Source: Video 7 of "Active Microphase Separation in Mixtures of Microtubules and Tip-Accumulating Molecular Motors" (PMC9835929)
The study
The authors mix purified, stabilized bovine-brain microtubules with human kinesin-4 (Kif4A), a motor that steps to microtubule plus ends and accumulates there, in sealed chambers with ATP and an ATP regeneration system. No cells are present. They vary the component concentrations and film how the material organizes.

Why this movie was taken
It belongs to the experiments with added polyethylene glycol (PEG), a polymer that bundles microtubules. The matching figure uses 0.5% PEG and 200 nM kinesin-4 at several tubulin concentrations, with networks aligned by shear at the start. The video's own caption gives no conditions. Grayscale wide-field fluorescence, most likely Alexa-647-labelled microtubules (brighter means more microtubules). Scale bar 500 µm. A clock in minutes is printed: 0 min on the first frame, 51 min on the last. The file may join several samples in sequence, so the clock, sample and contrast could change partway; this is unsure.

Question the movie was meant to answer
How does the microtubule network's shape, extent and motion change over time with PEG present, and does this depend on filament concentration?

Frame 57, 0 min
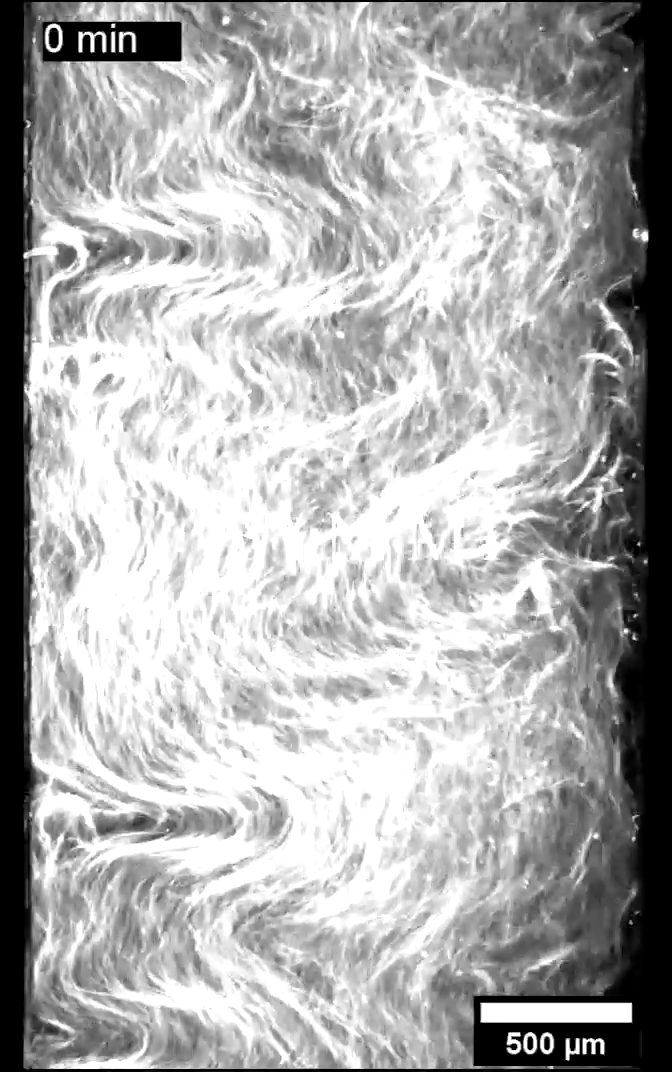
This is a cell-free active material: stabilized microtubules (13 µM, by the label shown before this sample), kinesin-4 motors and ATP, which the regeneration system replenishes. Kinesin-4 steps to microtubule plus ends and accumulates there, so if it also links filaments it can gather those ends together, a route to asters and contraction. PEG adds a depletion attraction that packs filaments side by side into bundles. In other PEG-bundled kinesin mixtures, motors slide antiparallel neighbours apart, so bundles lengthen and buckle. The experiment asks which tendency prevails, pulling inward or extending, and whether filament concentration decides it.

At 0 min the microtubules form a continuous, bundled network spanning nearly all of the roughly 2 mm wide chamber, with no separate asters evident. Neighbouring bundles share a local direction, but this alignment swings through broad bends and sharp hairpin folds, most clearly along the left wall, where darker, filament-poor pockets lie inside the folds. If shear first aligned this sample, that order is already distorted, probably by extensile buckling before filming began, although loading flow could also fold it. Along the right wall the network is thinner and frayed, which could mean early retraction or uneven filling. One frame cannot separate these, and saturation hides density differences in the brightest regions.

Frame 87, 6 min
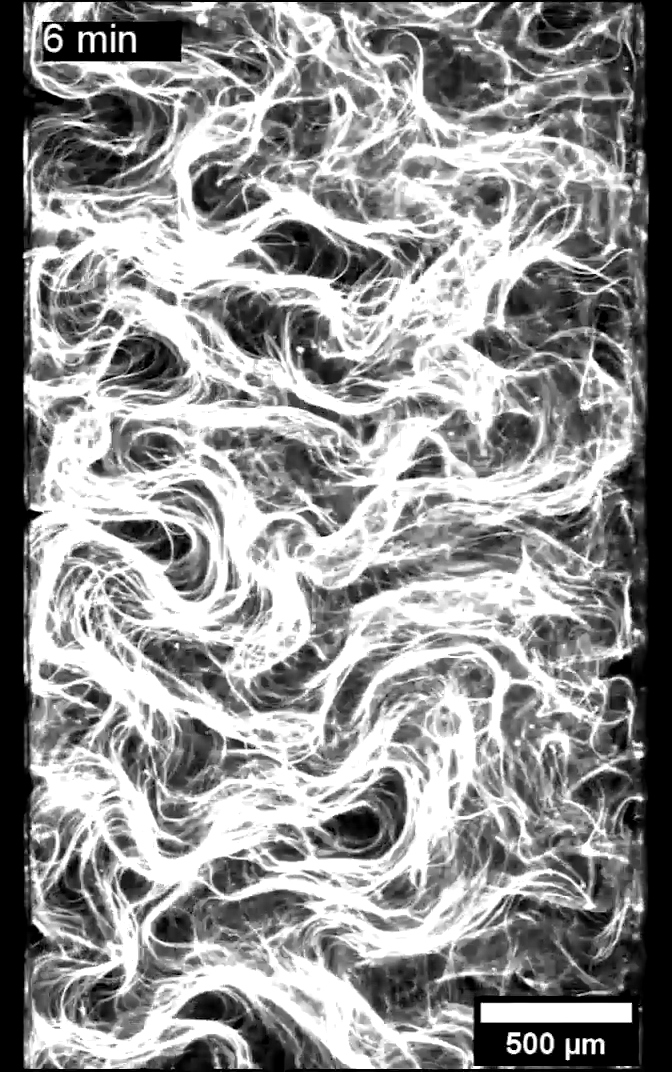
The motors and PEG are turning the nearly continuous network into a coarse mesh of thick bundles that extend, bend and fold. The hairpin near the lower left wall shows this best: its rounded end advances roughly 0.4 mm into the chamber in 6 min, while the bundles flanking its older part close together behind it. Growing bends across the chamber suggest extensile buckling: kinesin-4 probably slides antiparallel filaments apart, and lengthening bundles confined by their neighbours bow sideways, though polarity is not visible here.

Meanwhile filaments gather laterally and filament-poor gaps open, especially from about 1 to 6 min. PEG attraction probably drives this, perhaps helped by motors clustering plus ends, which would be contractile locally. Some early darkening between bundles could reflect changed contrast.

The network still reaches both side walls, and its ragged right margin has filled out. That weakens the early-retraction idea: condensation is local so far, without whole-network contraction.

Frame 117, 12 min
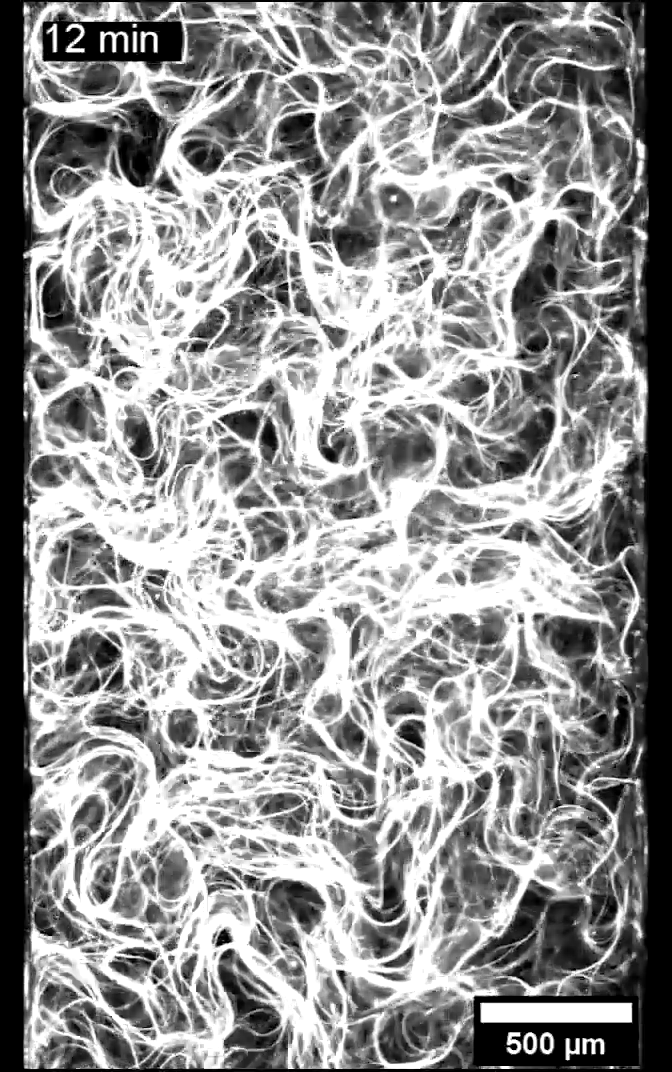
The active bundles are breaking their own large-scale order: thick, sinuous bundles splay into thinner strands that curve more tightly and cross one another. In the lower left, a broad U-shaped bend tightens, then opens by 11 to 12 min into a rounded loop spanned by thin strands, while the round filament-poor pocket to its right is squeezed into a slit. The large hairpin by the left wall also loses its form by about 11 min. This fits continued extension: kinesin-4 probably keeps sliding antiparallel filaments, so bends steepen until bundles split, and PEG lets freed strands join new neighbours. Wide-field overlap of strands at different depths could add to the crossing look.

The coarsening I described earlier now looks like a passing stage, because many gaps have filled with fine strands. A dense knot in the upper left tightens until about 10 min, then loosens instead of maturing into an aster. The network still spans the chamber, so extension outweighs global contraction so far.

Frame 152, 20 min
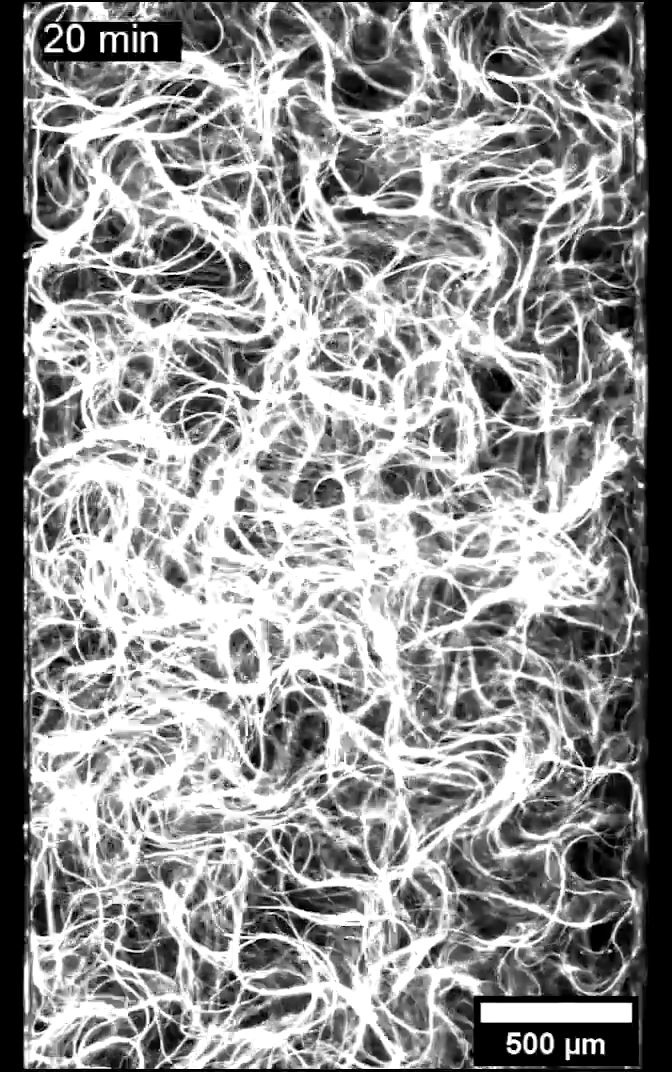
The network stays active and keeps extending, but its order is now local and short-lived: bundles repeatedly buckle, split and join new partners. In the upper left, the whorl of curved strands unwinds between about 13 and 16 min, then a thick bundle bowed around a filament-poor pocket straightens into a long diagonal strand by 20 min. The narrow hairpin near the bottom lengthens until about 16 min, then dissolves into its surroundings. Kinesin-4 sliding probably powers the bending, while PEG attraction lets crossing strands zip together again.

Most large gaps at 12 min, including the one at lower right, have filled with fine strands, so filaments are being redistributed rather than collected. Some bundles converge into a star shape near the bottom from about 16 min. This could be an aster-like plus-end cluster or just strands crossing at different depths, and it draws in no visible surrounding network. With both side walls still reached, nothing yet indicates global contraction.

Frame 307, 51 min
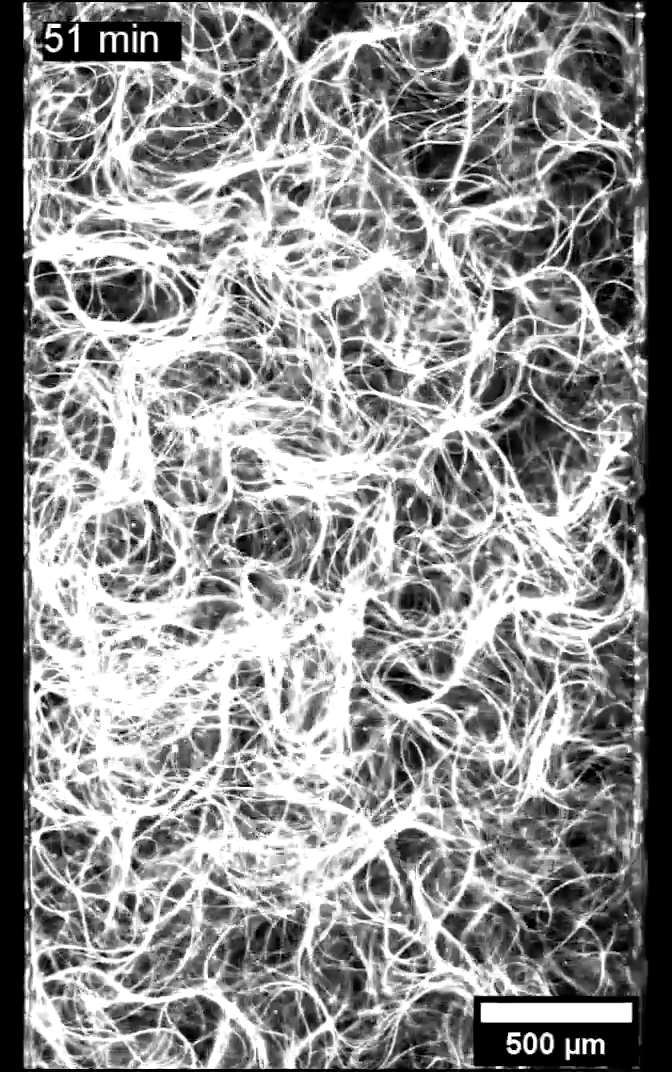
The microtubule network settles into sustained, disordered remodelling without collapsing, but its motion is slowing. Bundles still bend, split and rejoin so thoroughly that most of the pattern is new every 5 min, including between 46 and 51 min, so the motors are working, probably on regenerated ATP. Yet the typical bundle speed, about 22 µm per minute at the start and 13 at 20 min, falls to about 10 by 51 min. The bundles do not become broader overall, so motor wear, falling ATP or motors trapped at plus ends are likelier causes than stiffer bundles, though nothing here reports them directly. In the left half, curved strands wrap into a rounded whorl around 46 min, and its surroundings are rearranged by 51 min, as expected if sliding keeps buckling bundles.

The slanted bundle by the right wall persists throughout, so it is probably anchored to a surface. The star near the bottom is lost after about 25 to 31 min, making it an unlikely stable aster. Another star-like junction right of centre lasts from about 41 to 51 min and could be a local plus-end cluster, but it does not visibly draw in the network.

Filaments remain sparser on the right, yet both walls are still reached: extension dominates. The continuous clock suggests one sample, so concentration dependence stays untested.

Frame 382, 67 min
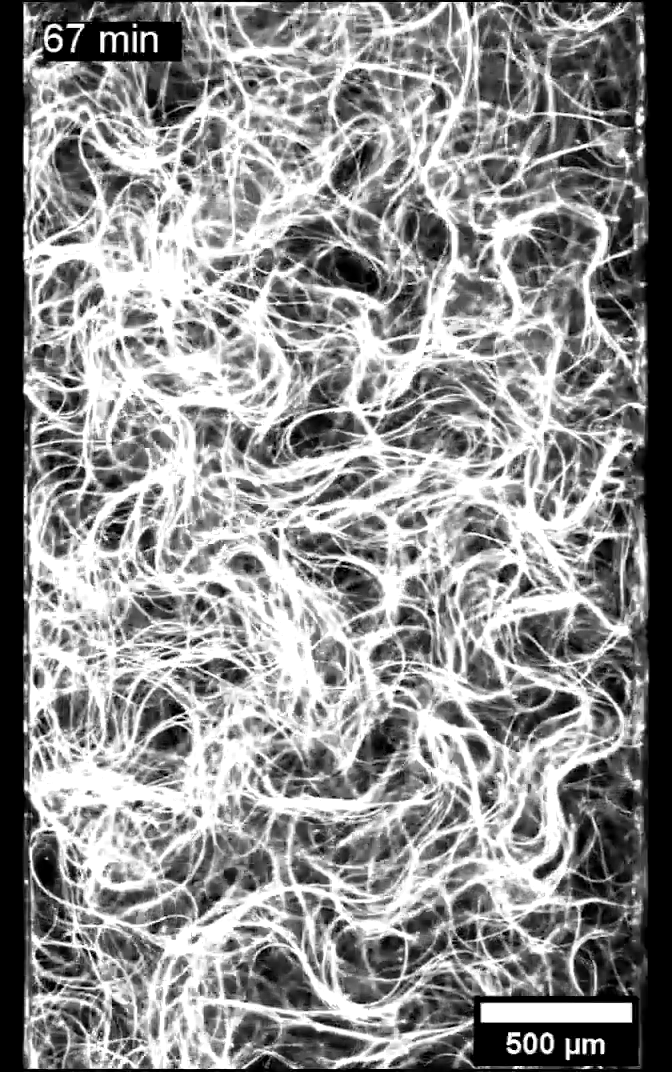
The microtubule network keeps extending and buckling after an hour, so the motors are still consuming ATP and neither arrest nor global contraction has set in. The clearest case is near the lower right wall: a thick, slanted bundle strengthens until about 60 min, then bends into an S-shaped fold by 67 min. This is what sliding-driven lengthening between confining neighbours should produce, although flow or pushing by adjacent bundles could contribute.

Gathering also occurs, but reverses. Strands in the upper left converge into a dense knot by about 60 min, then splay apart by 65 to 67 min. Likewise, a long bowed bundle in the centre thickens until about 60 min, then separates into thinner strands, and the star-like junction beside it loses definition. Local plus-end clustering therefore remains possible, but sliding seems to disrupt it.

Most of the pattern is still replaced within 5 min, but some thick bundles can be followed for 7 to 12 min. Bundles now move at about 9 µm per minute against 10 at 51 min, so the slowing continues gently.

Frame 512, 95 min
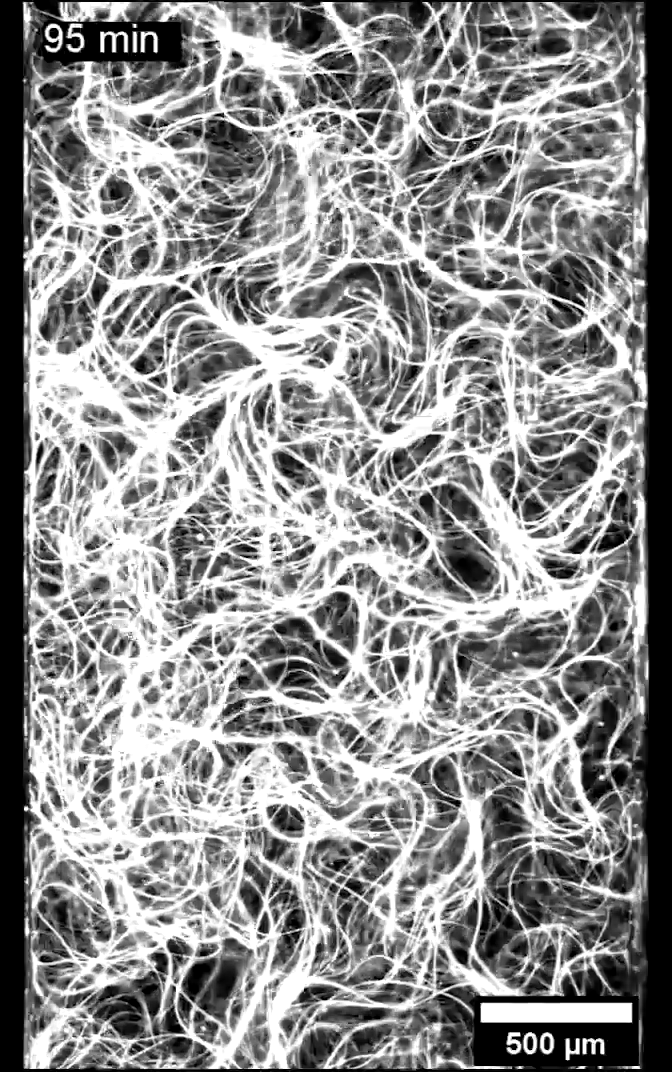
The network continues to turn over by extension, buckling and reconnection past 90 min, so kinesin-4 still has ATP and no global contraction follows. In the lower part of the field, a nearly straight bundle sags between 67 and 72 min and bows into a deepening U by 76 min, then is lost among steeper strands by about 81 min, as expected if sliding lengthens it until it splits. The S-shaped fold at lower right also disappears by about 76 min.

Bundles also converge locally. A star-like junction below centre is clear from about 81 to 90 min but looser by 95 min, without visibly drawing in its surroundings. In the upper left, a dense bundle persists from about 72 to 86 min, then its region opens into a branched, splayed array by 95 min. Plus-end clustering could make such junctions, though PEG zipping bundles together would look similar.

The slanted right-wall bundle can no longer be identified confidently, which weakens my suggestion of surface anchoring. Both side walls remain reached.

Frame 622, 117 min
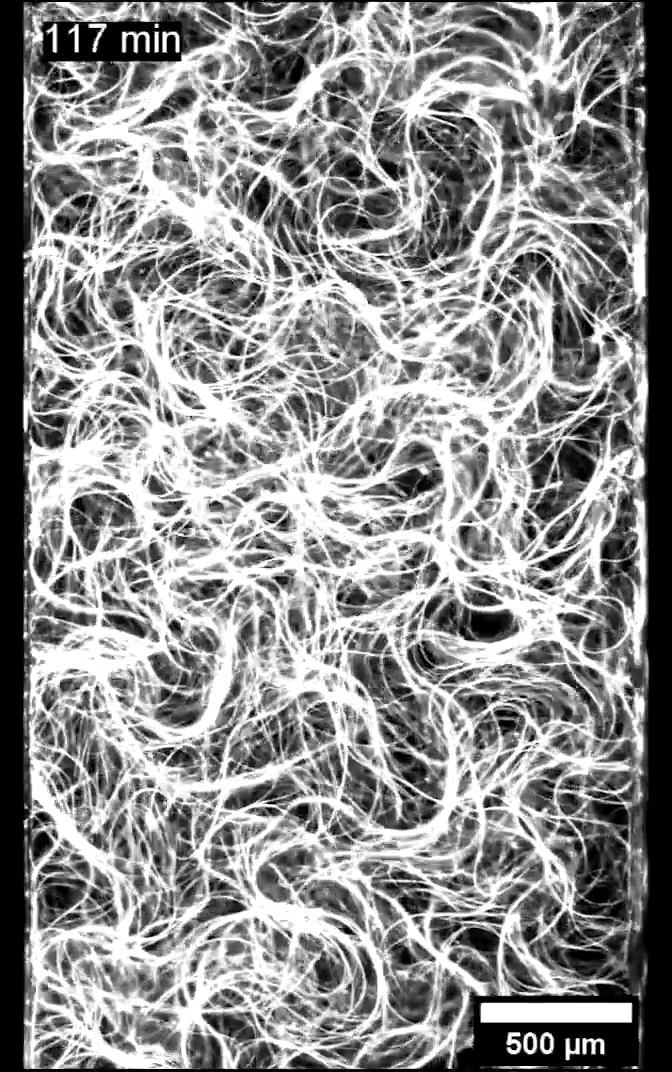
Two hours in, the motors still drive extension and buckling, and the network again takes apart its points of convergence rather than contracting into them. Near the bottom, bundles meet at a star-like junction that is sharpest at about 106 min and still recognisable at 110 min. By 114 min its arms have become sweeping curves, and by 117 min a thick bundle beside it bends into a long hook. If kinesin-4 clustered plus ends there, that hold was probably weaker than the sliding and the push of neighbouring bundles; a chance PEG-zipped crossing would also come apart this way.

The dense branched array in the upper left opens by about 106 to 110 min into a rounded mesh of curved strands, then blends into its surroundings. Near the left wall, a thick upright bundle at 110 min curls into a U by 114 to 117 min, as expected of a lengthening bundle that is confined. The network still reaches both walls.

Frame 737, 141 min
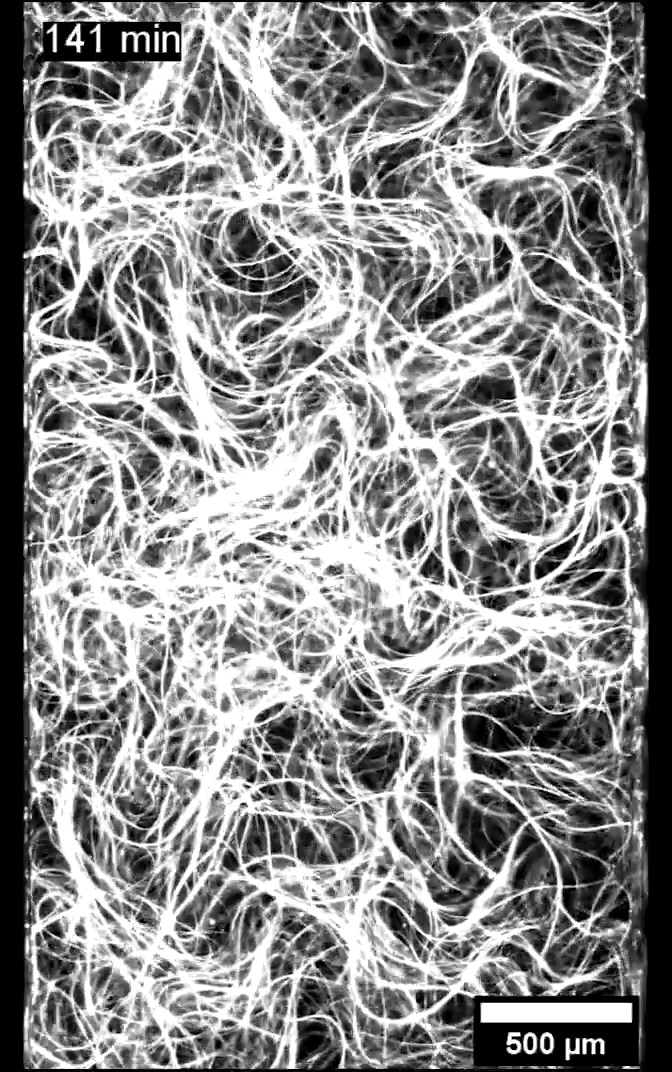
The network keeps extending, buckling and exchanging bundle partners past 140 min, so the motors still have ATP. In the lower half, the U near the left wall and a thick J-shaped bundle right of centre both sharpen by 121 min, then fray into thinner strands by about 126 to 130 min, as expected if sliding steepens bends until PEG cohesion no longer holds them. Between them, another bundle bows upward into a broad arch by 133 min. The filament-poor space beneath it then fills with fine strands by 137 to 141 min.

Strands also converge into a star-like junction near the centre, clearest at about 130 to 133 min, then it spreads into an irregular dense band by 141 min. That could be plus-end clustering undone by sliding, or a temporary PEG-zipped crossing; either way, no surrounding network is visibly drawn in.

A slanted bundle in the left half seems traceable from about 121 to 141 min, longer than earlier examples. This fits the field as a whole: bundles move at about 7 µm per minute, down from about 9 at 67 to 95 min, so structures survive longer. Both walls remain reached.

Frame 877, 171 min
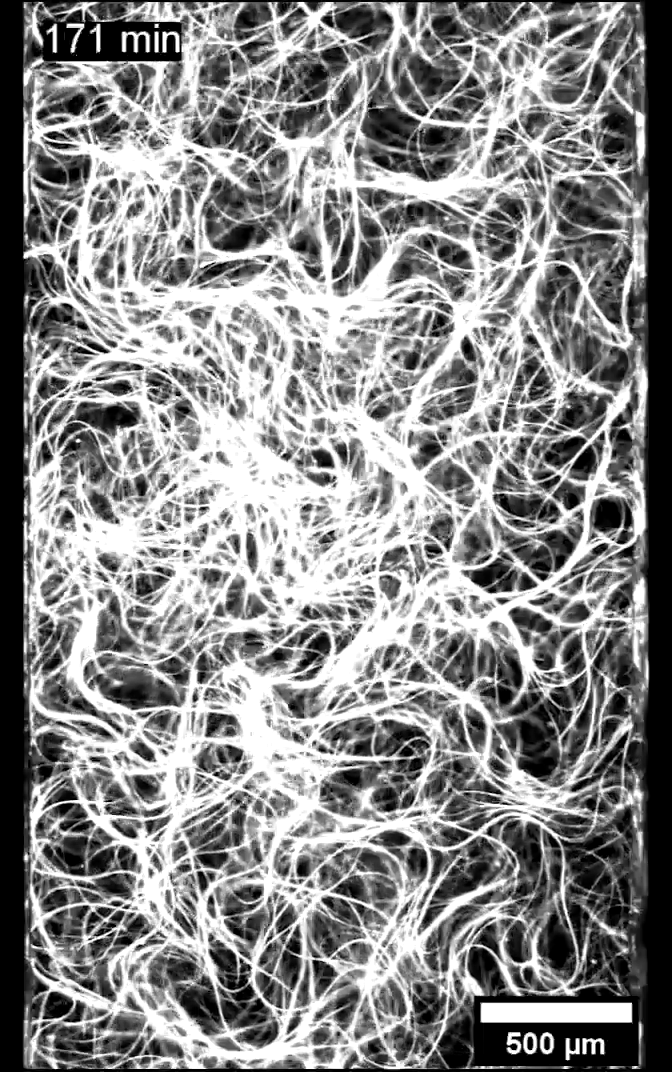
Nearly three hours in, the motors are still using ATP to extend, bend and reconnect bundles, but more slowly: bundles move at about 5 µm per minute, against about 7 at 141 min and 22 at the start. The slanted bundle in the left half, followed from about 121 min, stays recognisable until about 156 min, then splays and bends by 161 min and is lost by 166 min. Its 35 min lifetime fits that slowing, from motor wear or fuel decline for instance, although a thick, well-cohered bundle might also outlast its neighbours.

Left of centre, filaments remain densely gathered throughout. Their strands look most star-like at about 161 to 166 min, then spread into a finer mesh by 171 min. Plus-end clustering or PEG zipping could concentrate them, but saturation hides whether the mass is increasing. Below it, a thick bundle appears by 166 min and gains a hooked end by 171 min, while a compact junction near the lower left loosens. The network still reaches both walls, so none of this local gathering has become global contraction.

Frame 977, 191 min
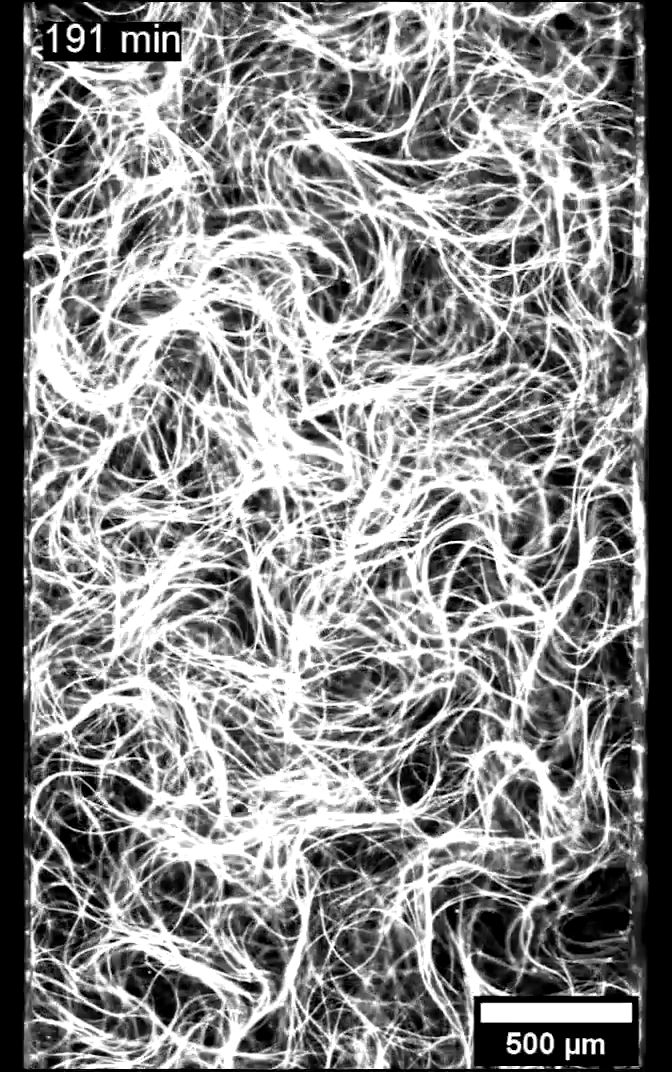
The network still extends and buckles past three hours, so the motors still have usable ATP. The clearest case is in the upper left: a thick bundle, gently bent at 171 min, sags toward the left wall by 177 to 181 min, then folds into a broad S. The S's lower bend has moved roughly 0.3 mm by 191 min. This is what sliding-driven lengthening between confining neighbours should produce, although flow from surrounding bundles could carry it too. Near the lower right wall, converging strands are likewise remodelled into a rounded arch by 185 min.

Gathering again reverses: the hooked bundle below the dense region splays by 177 min and is lost by 181 min, while the dense region itself thins and separates into distinct strands. That argues against steady contraction there.

The S-shaped bundle can be followed for about 15 min. Its bend travels well above the field's typical speed, which stays near 5 µm per minute, so local buckling can still be quick although the network as a whole has slowed. A filament-poor pocket opens at the lower right, yet both walls remain reached, so this looks like local redistribution.

